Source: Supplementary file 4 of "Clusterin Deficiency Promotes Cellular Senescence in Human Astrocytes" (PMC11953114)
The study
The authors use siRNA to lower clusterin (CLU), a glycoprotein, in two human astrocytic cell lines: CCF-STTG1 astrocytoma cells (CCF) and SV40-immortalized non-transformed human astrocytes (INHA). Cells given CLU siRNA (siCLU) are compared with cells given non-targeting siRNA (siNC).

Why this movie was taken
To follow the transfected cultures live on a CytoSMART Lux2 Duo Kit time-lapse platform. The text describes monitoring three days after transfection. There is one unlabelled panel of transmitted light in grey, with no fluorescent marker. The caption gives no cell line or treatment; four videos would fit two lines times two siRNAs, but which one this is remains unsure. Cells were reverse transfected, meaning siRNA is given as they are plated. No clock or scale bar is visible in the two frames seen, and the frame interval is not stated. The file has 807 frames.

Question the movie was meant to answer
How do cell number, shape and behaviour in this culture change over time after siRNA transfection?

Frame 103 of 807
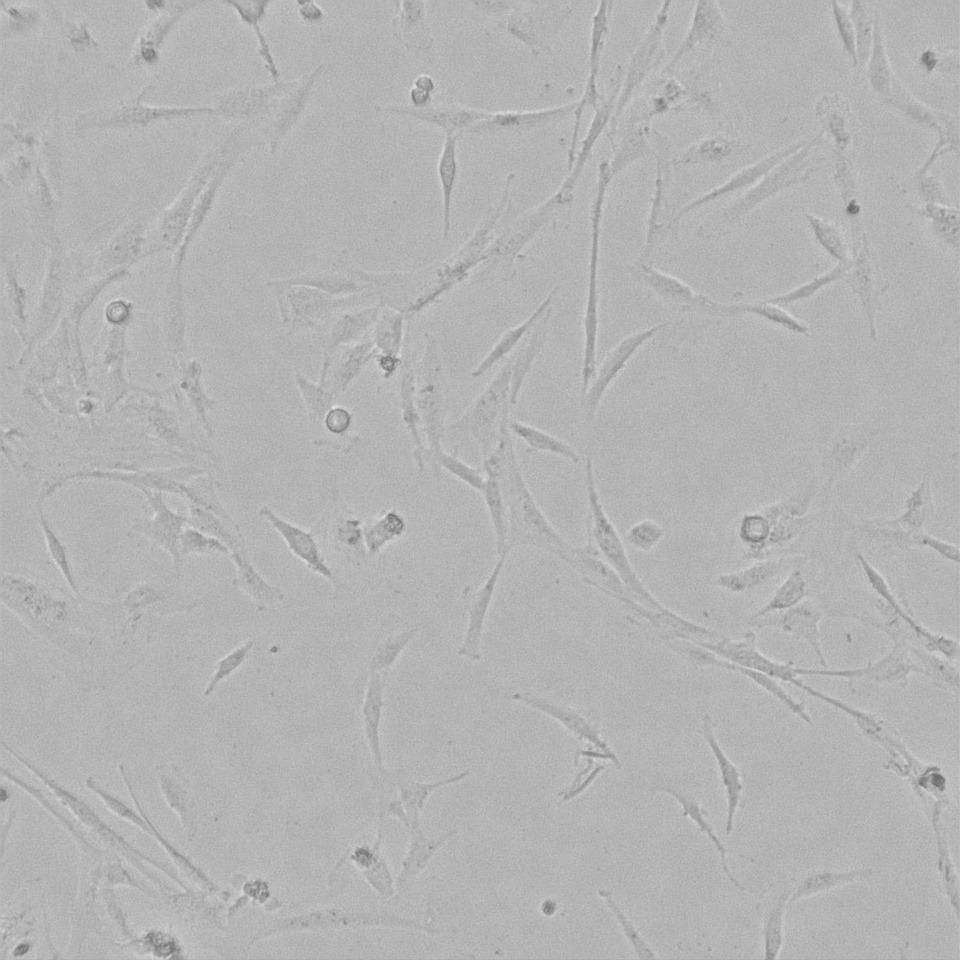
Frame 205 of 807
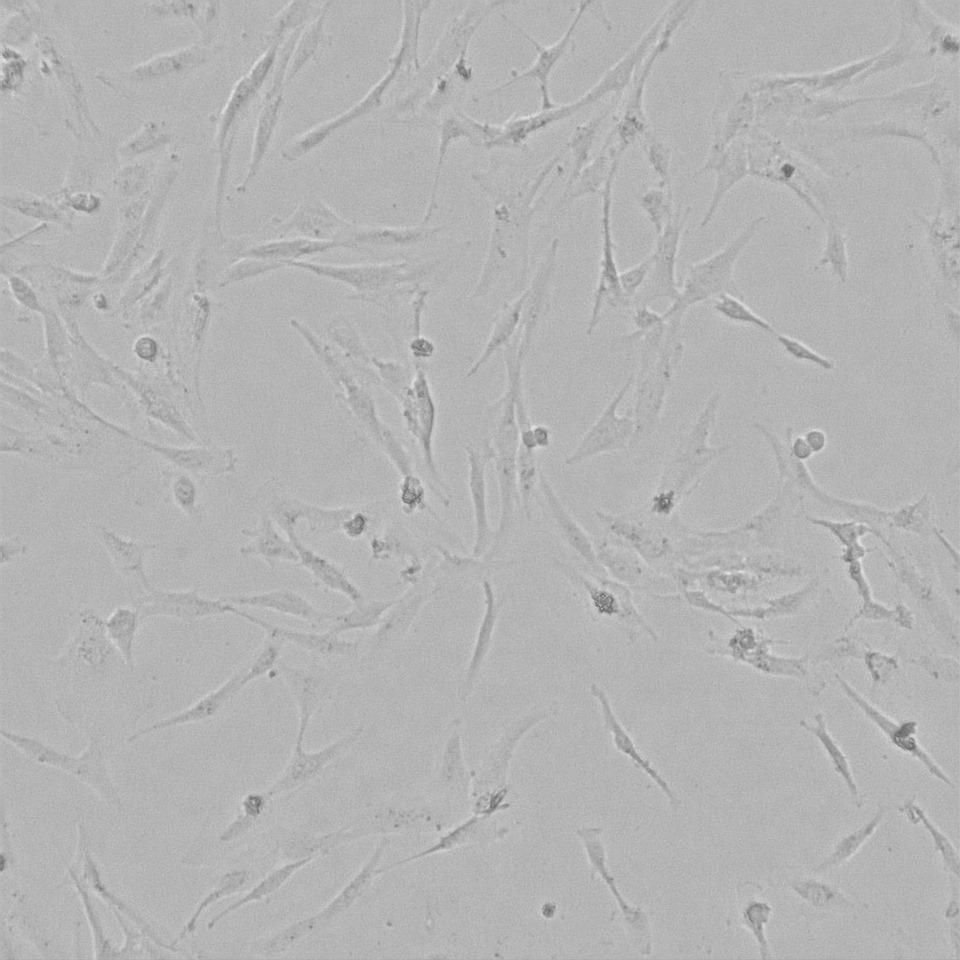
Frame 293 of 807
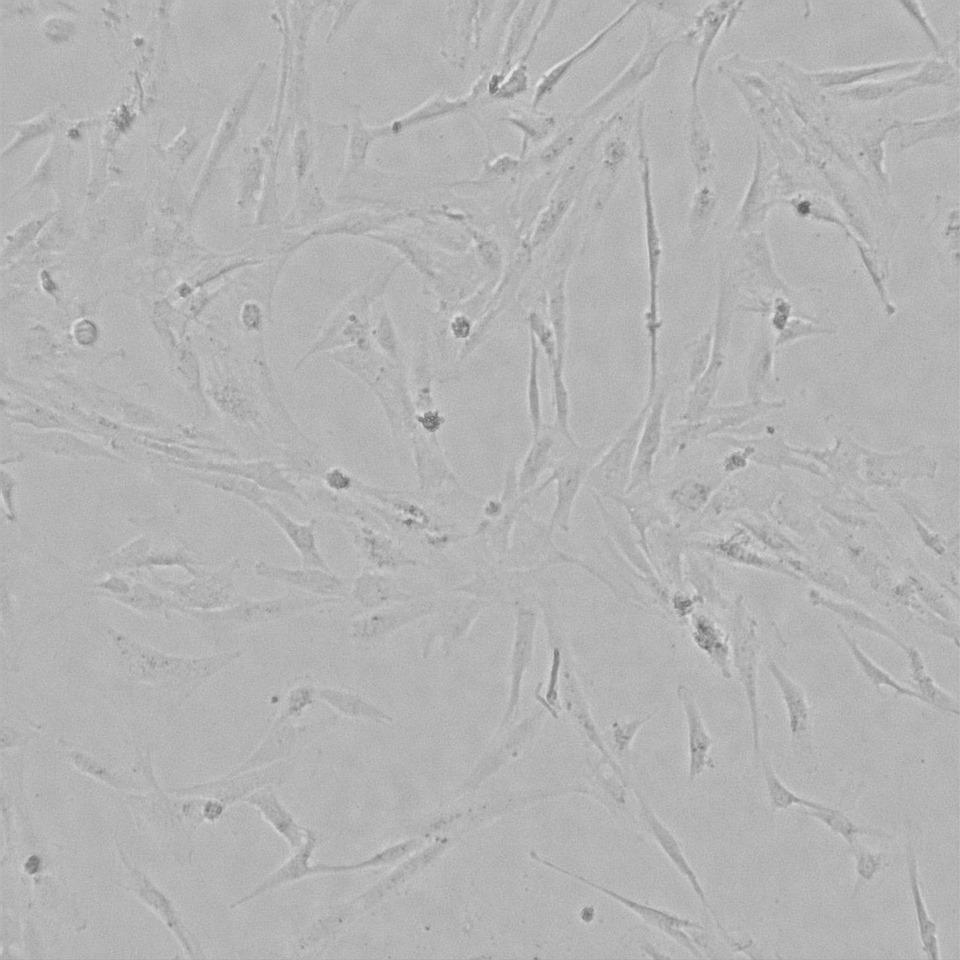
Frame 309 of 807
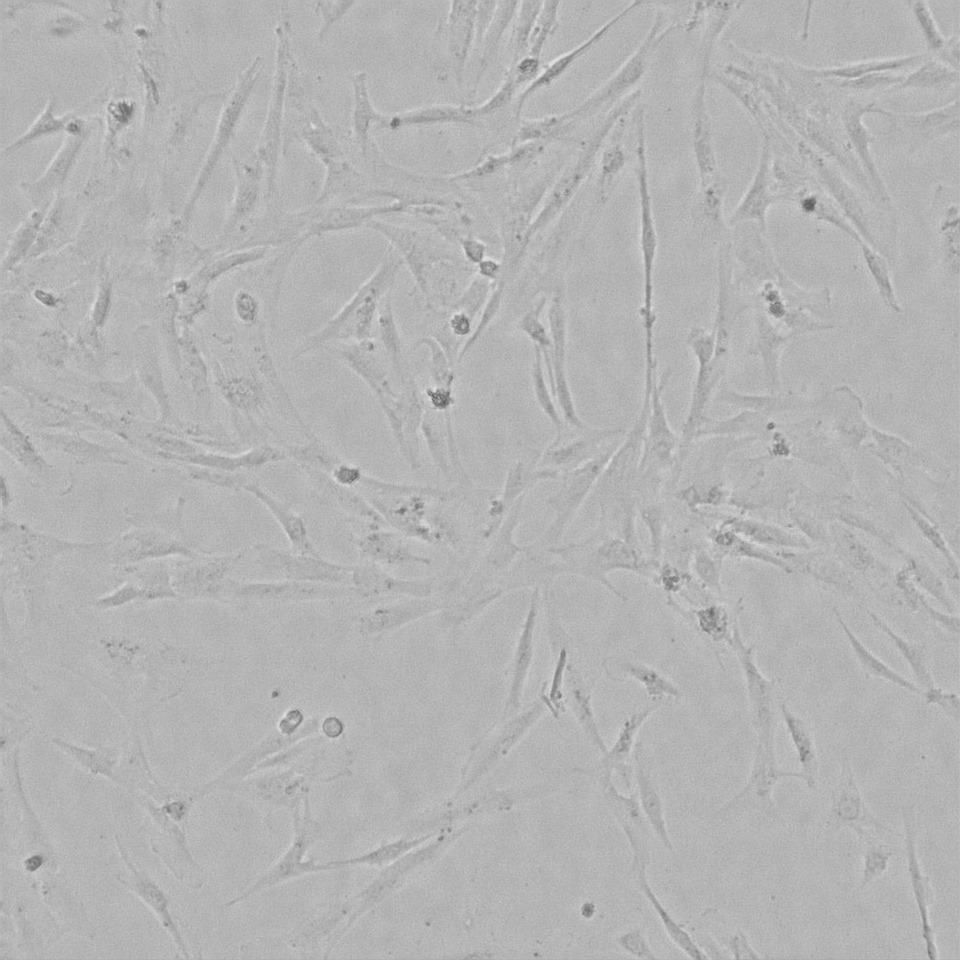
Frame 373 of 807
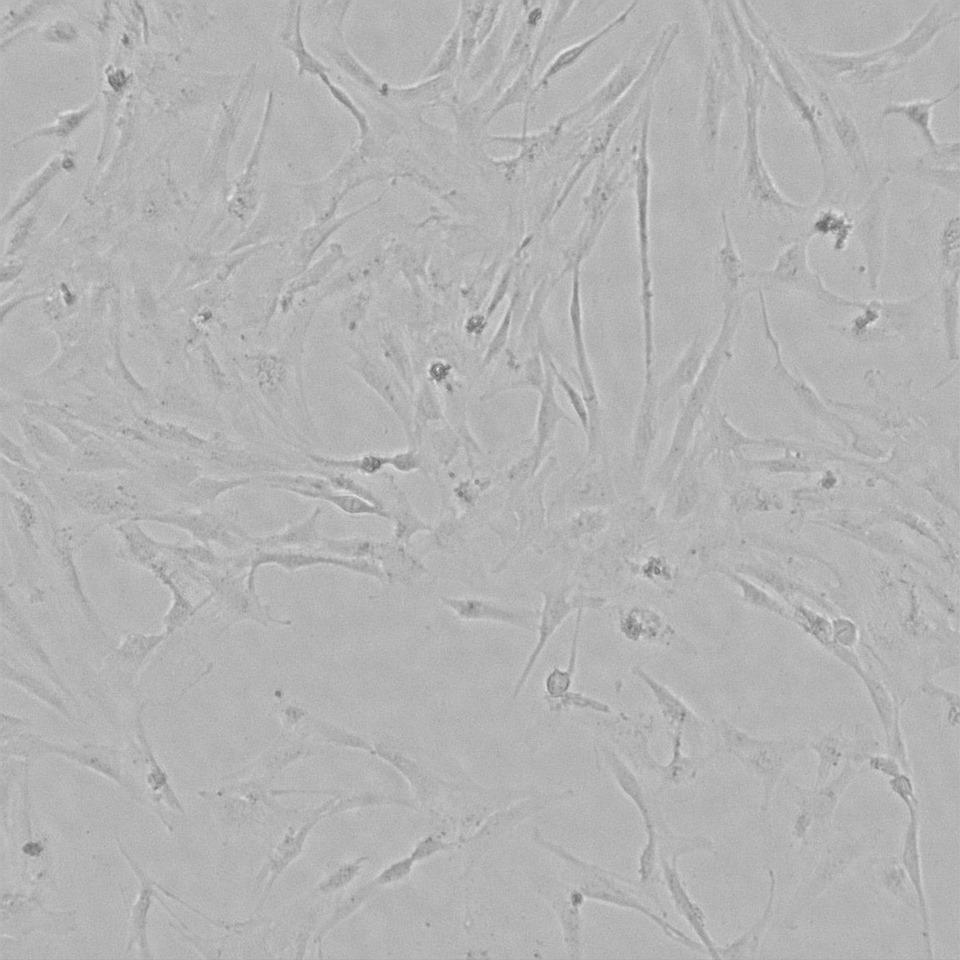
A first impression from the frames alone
Repeated deaths after a long, unsplit metaphase, beside fast normal divisions. Seen: round cells keep a bar across them without splitting, in the best-followed cases for about 30-40 frames or longer, then become dark and lobed or beaded and never spread, while neighbours split in about 10 frames or fewer. One slow cell (about 347-404) seems to exit and spread. Established: prolonged mitotic arrest lets cells either die or slip out as survival proteins such as Mcl-1 decline. Inference: a recurring chromosome-alignment or checkpoint problem in a subset of cells, with the two fates competing. Clusterin is linked to Bax restraint, so the death/escape ratio, rather than cell count alone, could be what the siRNA changes.

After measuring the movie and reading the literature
Slow cell divisions mostly finish; few end in death
In a film that is probably the control culture of immortalized human astrocytes, six of ten unusually slow cell divisions were seen to finish, one cell died without splitting, one died just after splitting into two, and for three the split was unclear.

The reader reported cells that stayed round with a bar across them, never split, and died. This holds for one of the three named cells. Cell B keeps its bar until frame 423, becomes lobed at 425 and stays as dark debris. Cell C keeps a bar until 605 but divides into two equal halves at 607; both daughters then bleb, darken and remain as debris. Cell A divides at 123; one daughter spreads, and the other's fate is unclear.

I detected round cells through the movie and read 141 tracks by eye. Forty-four ordinary mitoses had a detected round stage of median 3 images. Ten lasted about 11 to 25 images: six were seen to split, one died unsplit, and three were unclear. Deaths were 2 of 10, counting cell C. None was noted among the 44, which gives p=0.03, but this is fragile. Daughters were followed briefly, one ordinary cell has dark debris in its last tiles, and one long mitosis was left out. Recounting with these raises p to about 0.10. The groups were also timed differently, by one unblinded reader, and the detector missed cell C in a single-frame check. I therefore do not claim that delay raises the risk of death.

Prolonged rounding appears in all three other movies. A movie 2 cell stays round for over 40 images, then divides into spreading daughters. A movie 1 cell fragments after an ordinary-length round stage. Cells in movies 1 and 3 seem to flatten without splitting. Duration alone does not set fate.

Dark landmarks in the paper's Fig. 1F INHA siNC panel line up by eye with this movie near frame 309; the INHA siCLU panel resembles movie 3 near 301-321. No registration was computed, but this film is probably the control, so clusterin loss is an unlikely cause.

My best explanation, about 65%, is background mitotic delay in an SV40-transformed line with occasional death. A three-way division and a large G2-like peak in the control fit; neither tests it. Without DNA or caspase labels, an alignment defect and a Mcl-1 timer are untested, and transfection or light stress cannot be excluded.

The source paper, as far as I read it, reports no mitotic timing. Death during and after prolonged mitosis is well known (PMC4868679), and clusterin silencing delays mitotic exit in prostate cells (PMC4931290). What remains new is a small case in one probable control culture. Blinded mitotic timing in all four movies, with labelled DNA, would settle it.

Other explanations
1. Death and slippage competing as survival proteins decline (the reader's idea): 1 of 10 prolonged cells fits death in mitosis; no clear slippage was shown in this movie (#67 is unclear), though movies 1 and 3 each have an apparent case. Against: 6 of 10 divide, and C dies after splitting. As a contributor to some deaths, about 35%; untested.
2. Clusterin loss causing these events: against, this movie matches the siNC panel; movie 3 (INHA siCLU) gave too few clear mitoses for comparison. About 5%.
3. Transfection reagent, light or culture conditions: not excluded, no untransfected film. About 20%.
4. Cells already dying and only looking mitotic: against for B and C, a plate-like bar in both and an equal split in C; possible for other round cells. About 5% for B and C.
5. Repeated frames or focus artefact: against, all kept images differ and other cells divide normally in the same period. Under 2%.
Rivals 1 and 3 can act together with the main explanation.

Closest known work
Nearest, opened by keyword: PMC4868679. Same: long mitosis followed by death in mitosis or after it, with Mcl-1 as a timer. Differs: drug-arrested cancer lines. What is left as new here: only that such events occur without an antimitotic drug in one probable control culture of SV40-immortalized astrocytes, 2 deaths of 10 prolonged mitoses.
PMC4931290, opened by keyword: clusterin silencing delays mitotic exit through Cdc25C in prostate cancer cells. Differs: there the delay follows clusterin loss; here it is seen in the probable control.
Not opened, abstracts only: PMC7429963 (Drp1 and mitotic arrest), PMC6120658 (Mcl-1 timer).
Two searches for SV40 large T and mitotic delay returned nothing direct; that link is general knowledge, not read here.

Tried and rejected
First crops for B used wrong coordinates and were redone. The full-resolution ring template scored low for B and C (the C test position was also off). The half-size version found A and B but had no hit for C at frame 603; C's track was still recovered in the census, so the detector can miss real round cells and the census is not complete. First strip script failed, rerun in a check. The link between duration and death (p=0.031) was demoted because it fails under reasonable recounting (p about 0.09-0.10). No hours assigned. No cross-movie death/escape ratio computed: few clear mitoses in movies 1 and 3 and strong halos in movie 3.

